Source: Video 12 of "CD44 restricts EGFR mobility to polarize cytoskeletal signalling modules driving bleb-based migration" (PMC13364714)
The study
The authors squeeze human metastatic melanoma cells (A375M2) into a 3 µm high space with a low-adhesive coating (PLL-g-PEG), where many cells form blebs, including long-lived elongated ones called leader blebs. They ask how signalling proteins are arranged in these blebs and what this does for migration.

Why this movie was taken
It is a photobleaching (FRAP) experiment on confined live cells expressing EGFR–GFP, a fluorescently tagged growth factor receptor. Left panel: cell given control (scrambled) siRNA. Right panel: cell given pooled siRNAs against CD44, a transmembrane protein. Colour shows EGFR–GFP intensity on a 0–255 scale, dark purple low and pale yellow high. A small area near the base of the bleb, where it joins the cell body, is bleached with a laser. Laser scanning confocal imaging; the printed clock runs from -5 s to 99 s, about one frame per second, with bleaching near time zero. Scale bar 10 µm.

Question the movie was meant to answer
What happens to the EGFR–GFP signal in the bleached area over time, and does it differ between control and CD44-siRNA cells?

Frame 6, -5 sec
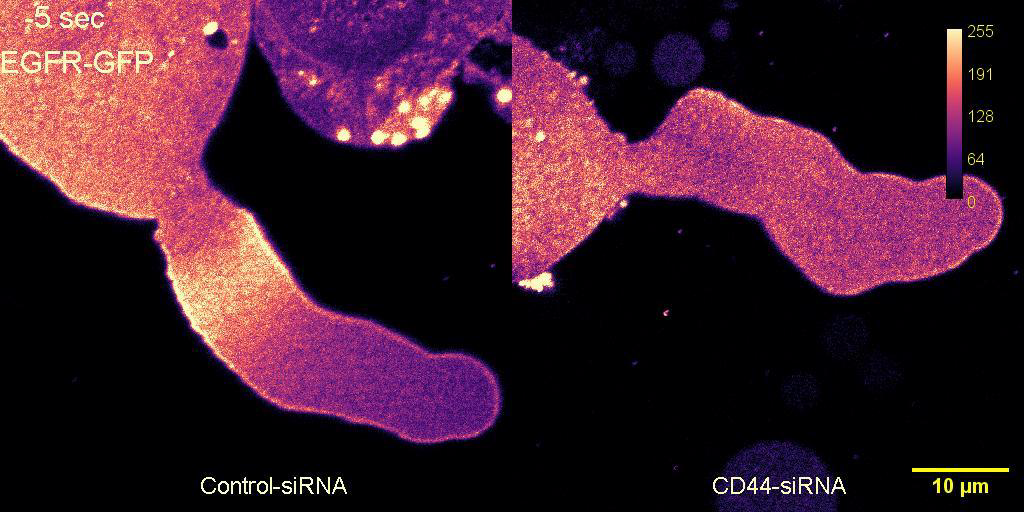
Each panel shows a melanoma cell flattened under confinement that has pushed out one long bleb, joined to the cell body by a narrow neck. In leader blebs described elsewhere, pressure from the contractile body inflates the membrane, and a thin actomyosin cortex flows from tip toward neck, driving the cell forward where adhesion is weak. EGFR spans the plasma membrane and can diffuse within it, but cortical flow, or obstacles tied to the cortex, could drag or trap it. CD44 is a candidate obstacle: in other cells it binds actin through ERM and ankyrin adaptors and acts as a membrane "picket" that slows its neighbours.

Before bleaching, the control cell holds EGFR–GFP in a dense band across the bleb base, just beyond the neck, fading toward a dim tip whose edge is still outlined by membrane receptor. The CD44-siRNA cell spreads EGFR much more evenly along its bleb, with no basal band. This fits CD44 helping to concentrate EGFR, though one cell per condition cannot establish it.

Bleaching will test what maintains the band. Fast refilling would mean receptors exchange freely despite the accumulation; slow or incomplete refilling would mean they are held in place. Absolute brightness also depends on expression level, so the distribution within each cell matters more.

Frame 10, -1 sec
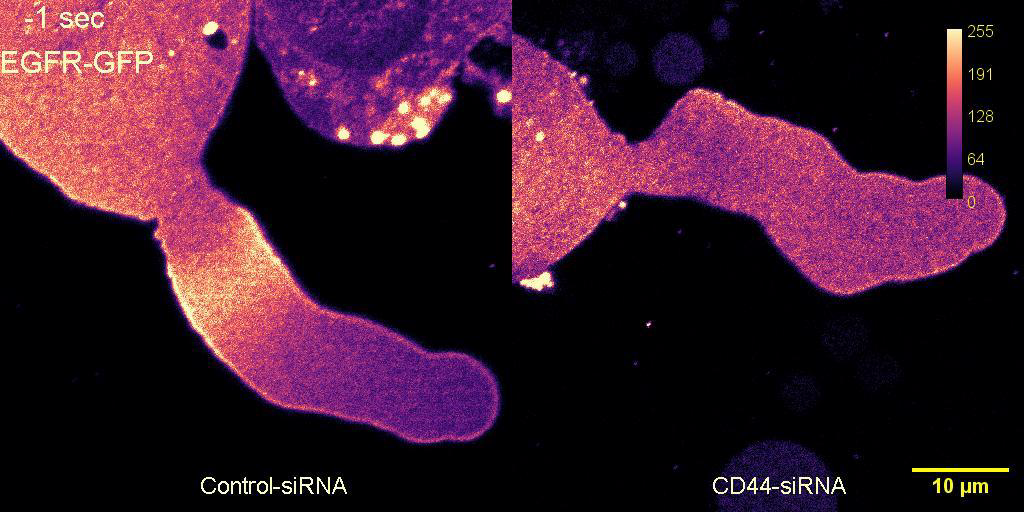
Neither cell visibly rearranges its EGFR in these four seconds, so this is the steady baseline for the bleach. The control cell keeps its basal receptor band in place, with the same fall-off toward the tip. This persistence does not show that the receptors are held. EGFR in other cells diffuses at roughly 0.1–0.3 µm²/s (0.24 at rest, about 0.1 just after EGF; PMC4605717), so a receptor would wander only one or two micrometres in this time, too little to blur a band several micrometres wide. A steady band could therefore be either trapped receptors or a balance between inward transport and diffusion.

The CD44-siRNA bleb also keeps its nearly even EGFR, except for a slightly dimmer patch just beyond the neck that was there already and should not later be mistaken for bleaching. Its tip creeps forward by perhaps 0.3 µm while the control outline holds, close to the limit of what can be judged. Both cells dim by a similar 7–9%, in body and bleb alike, so this is probably bleaching from imaging rather than receptor loss.

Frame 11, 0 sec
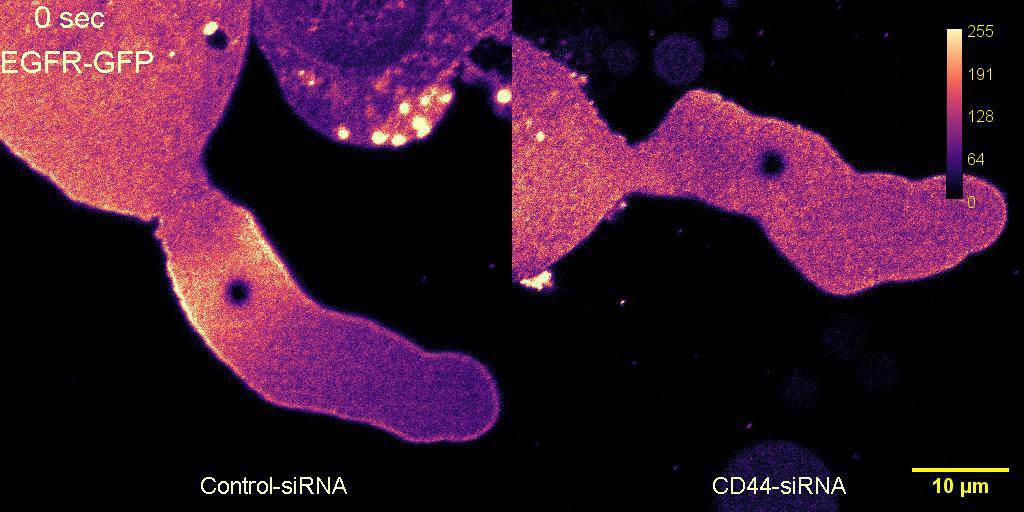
The laser has destroyed GFP on the receptors in a disc about 2.7 µm wide in each bleb, without visibly harming either cell: the outlines hold, and the bleached EGFR is presumably still there but dark. The control disc lies in the densest part of the basal band, so it also removes much of the signal at the band's crest; the CD44-siRNA disc lies just beyond the naturally dim patch, in evenly labelled membrane.

Both discs fall to about 15% of their earlier signal at the centre, so receptors in the upper and lower membranes were probably bleached together. That the holes are so well defined argues against a large pool of free cytosolic GFP, which would blur them in well under a second. In both blebs EGFR also dims for about 3 µm around the disc, probably through stray bleaching rather than receptor dispersal.

No difference in mobility can be judged yet. At the diffusion rates quoted earlier, unhindered receptors would half refill a disc this size in roughly 1–5 seconds; tethered ones would leave it dark. Cortical drag could instead shift the hole toward the neck.

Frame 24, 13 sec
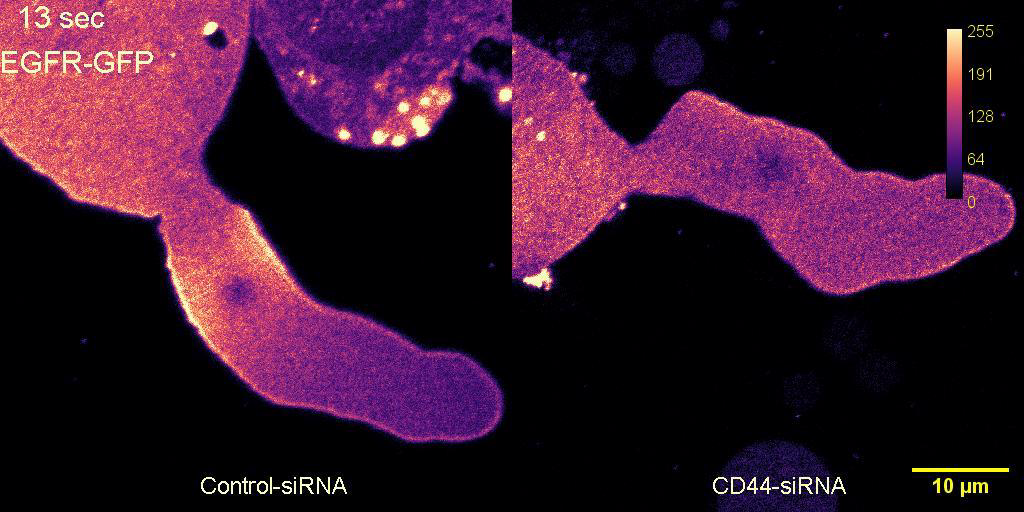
Bleached and unbleached EGFR are exchanging in both blebs. Receptors begin filling each dark disc within the first few seconds, and by 13 seconds the control centre has regained roughly 40–45% of its lost signal relative to neighbouring membrane, the CD44-siRNA centre roughly 50–55%. Each hole widens as it fills, to about one and a half times its starting width in both cells. That pattern suggests lateral diffusion in the membrane; vesicle delivery would refill the disc without widening it.

The control band is therefore not made solely of immobile receptors. Refilling is nevertheless slower than the 1–5 second half-time I estimated for free diffusion, so transient obstruction is plausible in both cells. The CD44-siRNA bleb is already slightly ahead by 3 seconds, which fits CD44 slowing EGFR. However, in an untreated cell from the same study a similar basal spot regains about 60% by 13 seconds, so a gap of this size lies within the range between cells. That cell's tip spot recovers faster still, which suggests that mobility is lower at the base.

Neither hole moves detectably toward its neck, so cortical flow is not visibly dragging receptors here. The CD44-siRNA tip advances about 0.9 µm, the control tip about a third of that.

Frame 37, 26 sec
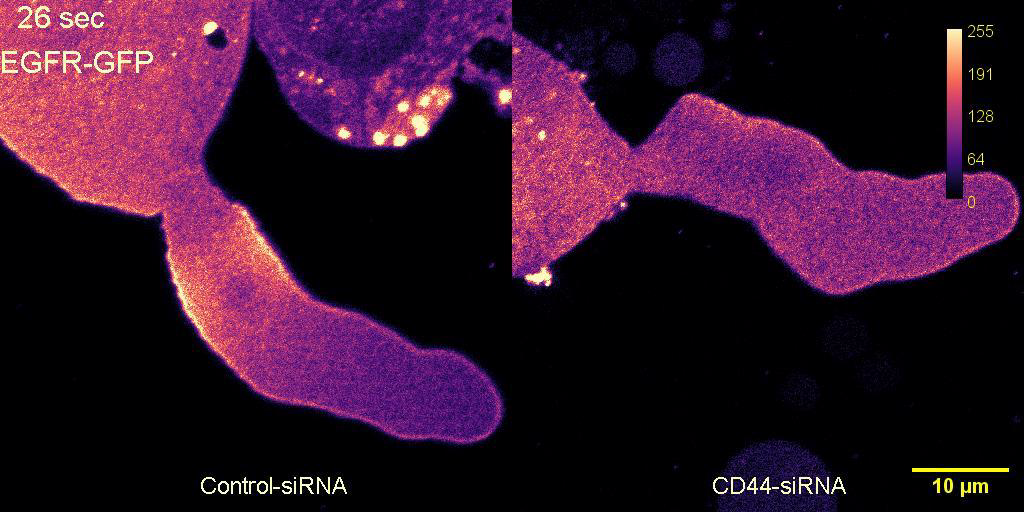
EGFR keeps mixing laterally in both blebs, with the CD44-siRNA cell ahead. By 26 seconds its bleached centre is only about 20% dimmer than its surroundings, a broad dip merging with the naturally dim patch beside it. The control centre is still about 30% dimmer, and remains recognisable at its original place in the basal band.

Both are deeper than the 5–15% that freely diffusing receptors, at the rates quoted earlier, should leave by now, so EGFR is slowed at the base of both blebs. The depth of each dip fits simple diffusion at roughly 0.035–0.04 µm²/s in the control and 0.06–0.07 µm²/s in the CD44-siRNA cell. No held fraction is needed to explain the control's remnant. Frequent short-lived obstruction by CD44 pickets could lower the effective rate in this way, though EGFR clustering, other cortical proteins or ordinary variation between cells could too.

The band and its gradient persist, and the control spot does not drift detectably toward the neck. The CD44-siRNA hole shifts a few tenths of a micrometre, tipward if anything. In another movie of this study, EGFR and a membrane marker also move from neck toward tip, so inward cortical drag gains no support.

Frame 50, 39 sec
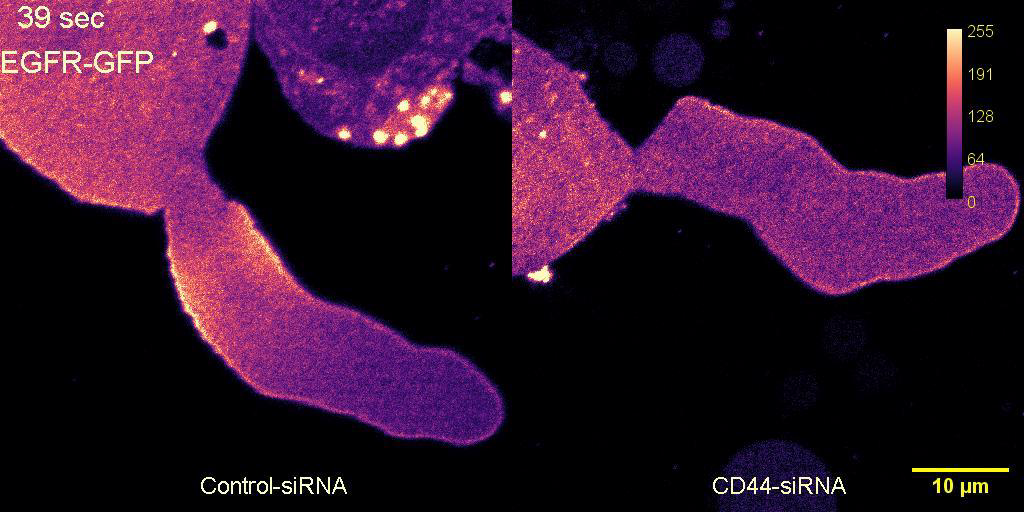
EGFR keeps refilling both bleached areas, and the control still lags. Its spot has lost its sharp outline and become a broad hollow in the band, but its centre remains about 23% dimmer than neighbouring membrane, against about 11% in the CD44-siRNA bleb. The control's receptors are thus delayed rather than fixed: its hollow keeps shrinking as slow diffusion predicts, and any immobile fraction is probably small.

The control band remains densest near the neck, but that does not yet require anything to hold it there. At the slow rate estimated from this spot, a receptor wanders only about 1.5–2 µm along the bleb in 39 seconds, too little to flatten a band roughly 10 µm long. Slow mobility alone could preserve the enrichment over this time, whatever built it.

Dragging by cortical flow looks less likely. The centre of the control hollow has moved no more than about 0.2 µm, whereas drag at 0.03 µm/s would have carried it about 1 µm. In another movie of this study, jasplakinolide, a drug that stabilises actin filaments, leaves EGFR concentrated toward the bleb base.

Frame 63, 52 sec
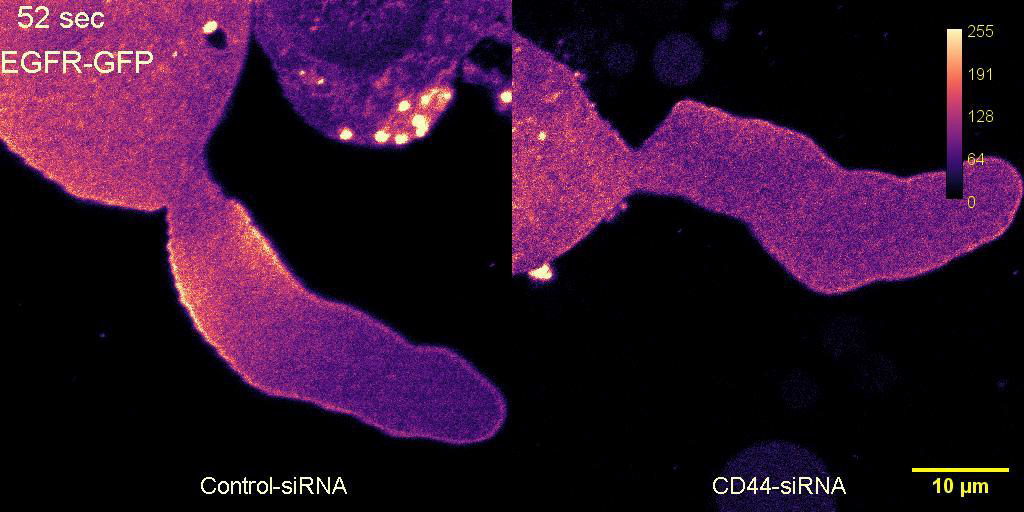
EGFR in both blebs is nearing an even mix of bleached and unbleached receptors, the control last: its centre is still roughly 16–20% dimmer than its flanks, while the CD44-siRNA centre has settled near 10%, where the uneven background limits judgement. The first 40 seconds therefore carry most of the evidence about recovery speed.

The control band is still informative because its two sides differ. Receptors thin out gradually toward the tip, but on the neck side their density drops across only about 2 µm. Even at the slow rate measured in this band, diffusion should have widened that edge to about 4 µm by now. Something local probably maintains it: a binding zone ending there, a diffusion barrier, or movement of receptors against one.

Both necks are also tightening, the control's from about 7 to 6.5 µm and the CD44-siRNA cell's from 5.6 to 4.7 µm since the start. Myosin contraction is a likely cause, since myosin II concentrates at the neck of other melanoma leader blebs (PMC4522647), but it is not labelled here.

The CD44-siRNA bleb re-forms no basal band. Its tip creeps on and reaches the field's edge at about 51 seconds, so even EGFR does not prevent slow extension.

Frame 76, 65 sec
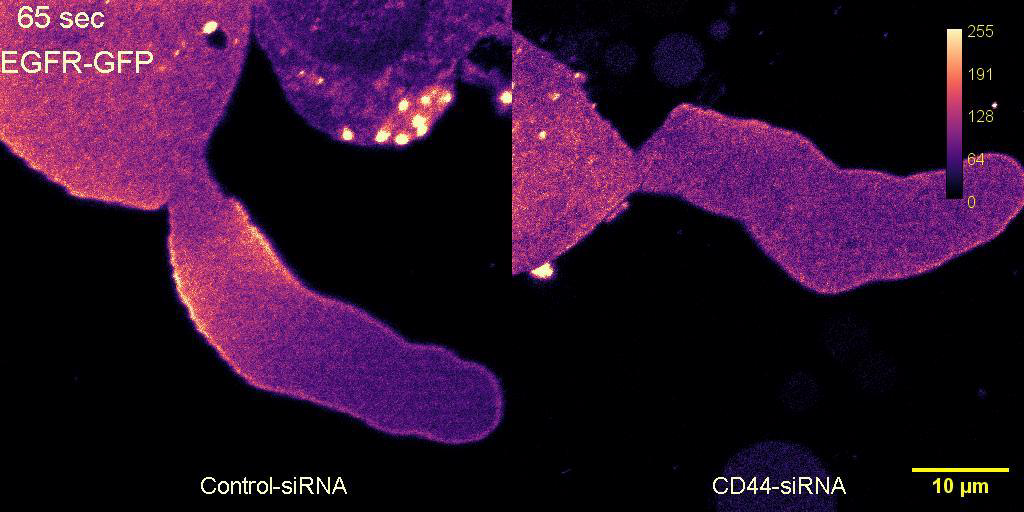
Both blebs hold their EGFR distributions with little change. The control cell keeps its basal band, dense beyond the neck and tapering toward the tip, while the CD44-siRNA cell still forms none. The bleached centres are now within about 15% of their surroundings in both cells and no longer tell them apart. At the slow rate measured in the control band, a receptor would have wandered only about 2 µm along the bleb by 65 seconds, so the band's survival by itself is weak evidence of active maintenance. The neck-side edge says more: it remains about as steep as before, and lies within a micrometre of its earlier place, nearer the neck if anything.

Extra membrane is another possible explanation. The control bleb's outline is jagged along the bright base, so contraction may be wrinkling the membrane there, and folds would hold more receptor per unit area. But in another cell of this study a general membrane marker (CAAX–eGFP) spreads almost evenly along its leader bleb, so folding is unlikely to be the main cause.

The control tip retracts by perhaps 0.3 µm, so a basal EGFR band does not guarantee extension at every moment. The CD44-siRNA tip continues past the field's edge, preventing a reliable measure of its advance.

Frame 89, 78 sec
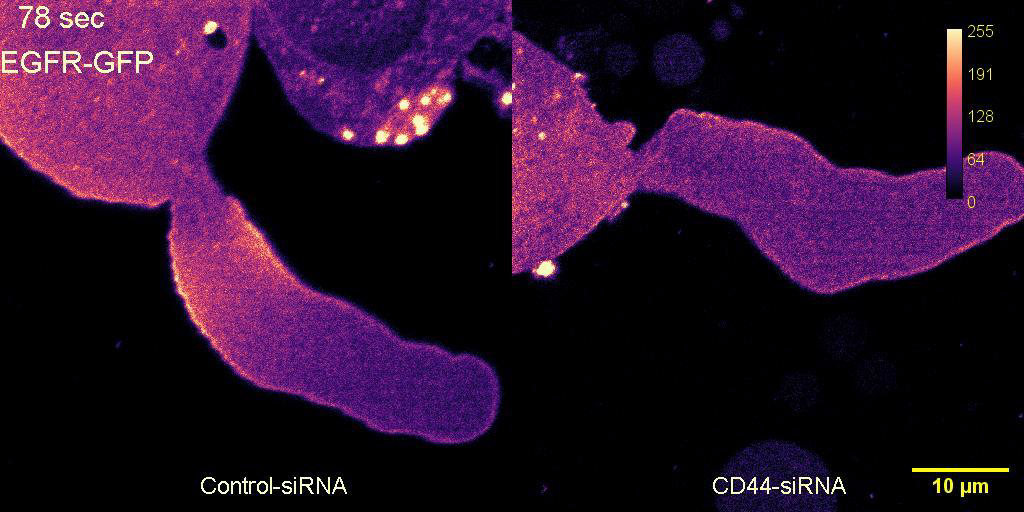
The CD44-siRNA cell pushes out a second, small bleb from its body, right beside the neck. It appears between 67 and 69 seconds, swells to roughly 2 µm by about 74 seconds, then stops growing and holds its size. Such fast rounded swelling fits pressure driving membrane outward where the cortex has torn or let go. In other blebbing cells, actin and myosin then reassemble under the membrane and pull it back; growth has stopped here, but no retraction is visible by 78 seconds. EGFR labels the new bleb about as strongly as the adjoining body, so receptors enter along with the membrane. Losing CD44 might weaken membrane–cortex attachment through its ERM links, but an untreated cell in another movie of this study has many such blebs around its neck, so they do not require CD44 loss.

The new bleb does not visibly disturb EGFR in the leader bleb, which still forms no basal band. The control keeps its band while its tip withdraws perhaps another 0.3 µm, so band maintenance does not depend on tip advance over this interval.

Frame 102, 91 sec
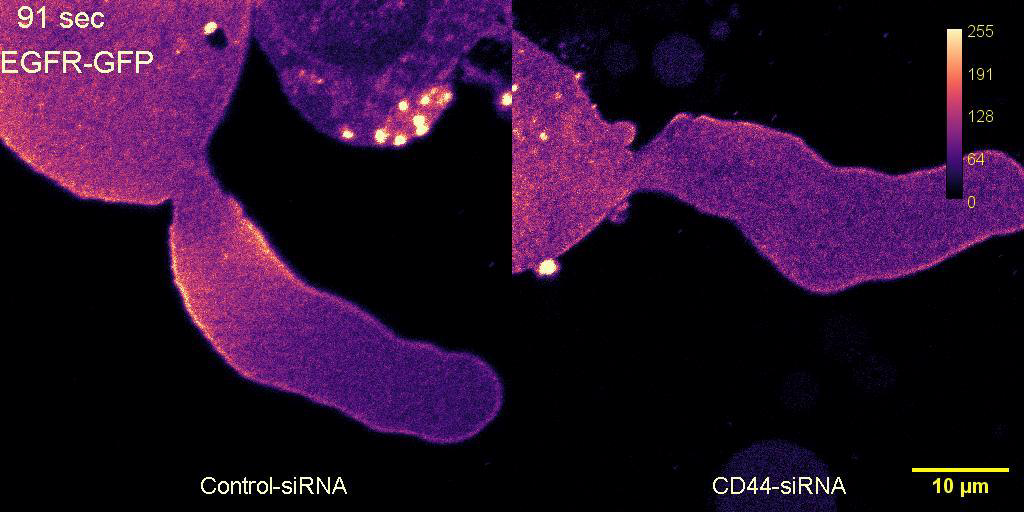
The CD44-siRNA cell releases membrane at another site: between 89 and 91 seconds, a small rounded bulge about 1–1.5 µm across swells out on the opposite side of the neck, where a narrow flap of membrane already lay against the body. Such speed fits pressure pushing out locally detached membrane, and the bulge is still growing at 91 seconds. The bleb that formed at 67–69 seconds persists at its earlier size, with no retraction over more than 20 seconds. Two sites flanking the neck hint that cortical attachment is weak or contractile stress high there, but cannot tie this to CD44 loss. The neck itself keeps tightening in both cells, which makes high contractile stress plausible.

EGFR remains nearly even along that cell's leader bleb, so small blebs nearby do not visibly redistribute it. The control keeps its basal band while its tip regains about 0.2 µm. The band has now persisted through both slight withdrawal and slight advance, which suggests that it does not depend on the tip's momentary direction. Its neck-side edge keeps its steepness and place within about half a micrometre.

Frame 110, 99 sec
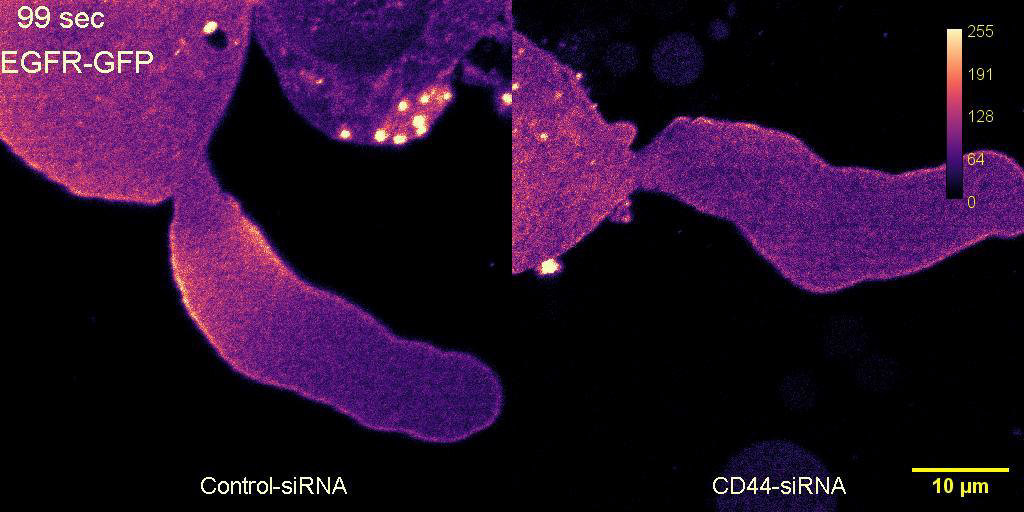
Both cells end with EGFR mobile but differently distributed, and the leader blebs change little over these eight seconds. The control cell still holds its basal band, with a steep neck-side edge and a taper toward the tip, while the CD44-siRNA bleb remains nearly even. Both bleached centres are within about 10% of neighbouring membrane, so nearly all receptors in both cells exchange on this timescale. The control took longer, which fits CD44 slowing EGFR through reversible obstruction, but one cell per condition and the spread between cells leave this unproven. What maintains the control band also remains open: a binding zone or a barrier at the neck fits the persistent edge better than slow cortical drag, for which the spot gave no evidence.

In the CD44-siRNA cell, the newest bulge swells until about 92 seconds, reaching nearly 2 µm across, then abruptly becomes irregular, with bright points of receptor-rich membrane from 93 seconds onward. It does not clearly shrink by 99 seconds. Its membrane is probably crumpling as pressure is relieved or new cortex begins to contract, though without an actin marker this is a guess. The older bleb across the neck stays rounded, so the two sites behave differently.

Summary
Contractile pressure probably inflates these leader blebs. EGFR in their membrane keeps mixing laterally, yet its overall distribution differs between the cells and persists. Before bleaching, the control cell concentrates EGFR in a basal band that ends steeply near the neck and tapers toward the tip; the CD44-siRNA cell spreads it nearly evenly. Bleaching at 0 s leaves dark discs about 2.7 µm wide, the control's in the densest part of its band. They fill and widen together, as lateral diffusion predicts. The CD44-siRNA centre is about 20% dimmer than its surroundings at 26 s and 11% at 39 s; the control centre is about 30% dimmer at 26 s and 23% at 39 s, with a faint hollow beyond 50 s.

The control's enrichment survives to 99 s. Away from the bleached spot, the band keeps about as much of its signal (62–66%) as the tip (67%) and slightly more than the body (57%), so the band's lost crest is mostly the bleached spot itself. Both necks tighten throughout. The CD44-siRNA bleb lengthens slowly, and its cell body forms small blebs at 67–74 s and 89–92 s.

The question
EGFR–GFP recovers in both cells as unbleached receptors enter the bleached area, and it recovers faster in the CD44-siRNA cell. The centre regains half its lost signal in about 13–22 s in the control and 8–14 s with CD44 siRNA, depending on the reference region. By 26 s they have regained about 55–65% and 70–80%. Simple diffusion at about 0.035–0.04 and 0.06–0.07 µm²/s describes the two cells, with no immobile fraction needed in either. Both are slower than the roughly 0.24 µm²/s reported for resting EGFR elsewhere (PMC4605717, PMC11701368).

This agrees with CD44 reversibly slowing EGFR at the bleb base, but does not prove it. It is one cell per condition, and in an untreated cell from another movie of this study a similar basal spot refilled about as fast as the CD44-siRNA cell here. Recovery curves from many cells are needed.

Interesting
The control's neck-side EGFR edge stays about 2 µm wide to the end, although diffusion at the measured rate should have widened it to about 5 µm. A diffusion barrier or binding zone would explain this. The long band itself needs no such upkeep, because slow receptors would barely flatten it in 99 s. Other movies of this study weaken two alternatives: a membrane marker shows no basal band, arguing against folded membrane, and EGFR stays enriched toward the base in a jasplakinolide-treated cell, arguing against cortical drag. I am fairly confident of the edge, not its cause. Bleaching across it in many cells, with CD44 imaged alongside, would test this.

Both necks narrow between -5 and 99 s, the control's from roughly 7 to 5.5 µm and the CD44-siRNA cell's from about 5.6 to 4.3 µm. The CD44-siRNA bleb base also narrows as its tip advances. Contraction there could squeeze cytoplasm tipward. Narrowing is clear, the mechanism a guess; imaging myosin II and inhibiting it locally would test this.

The CD44-siRNA cell blebs on both sides of its neck; one bleb persists for about 30 s, while the other becomes irregular within about 4 s without clearly shrinking. Cortical attachment may be weak there. The events are clear, but an untreated cell in another movie also blebs around its neck, so a CD44 link is very uncertain. Counting neck blebs in many cells, with actin and ezrin markers and CD44 rescue, would test it.

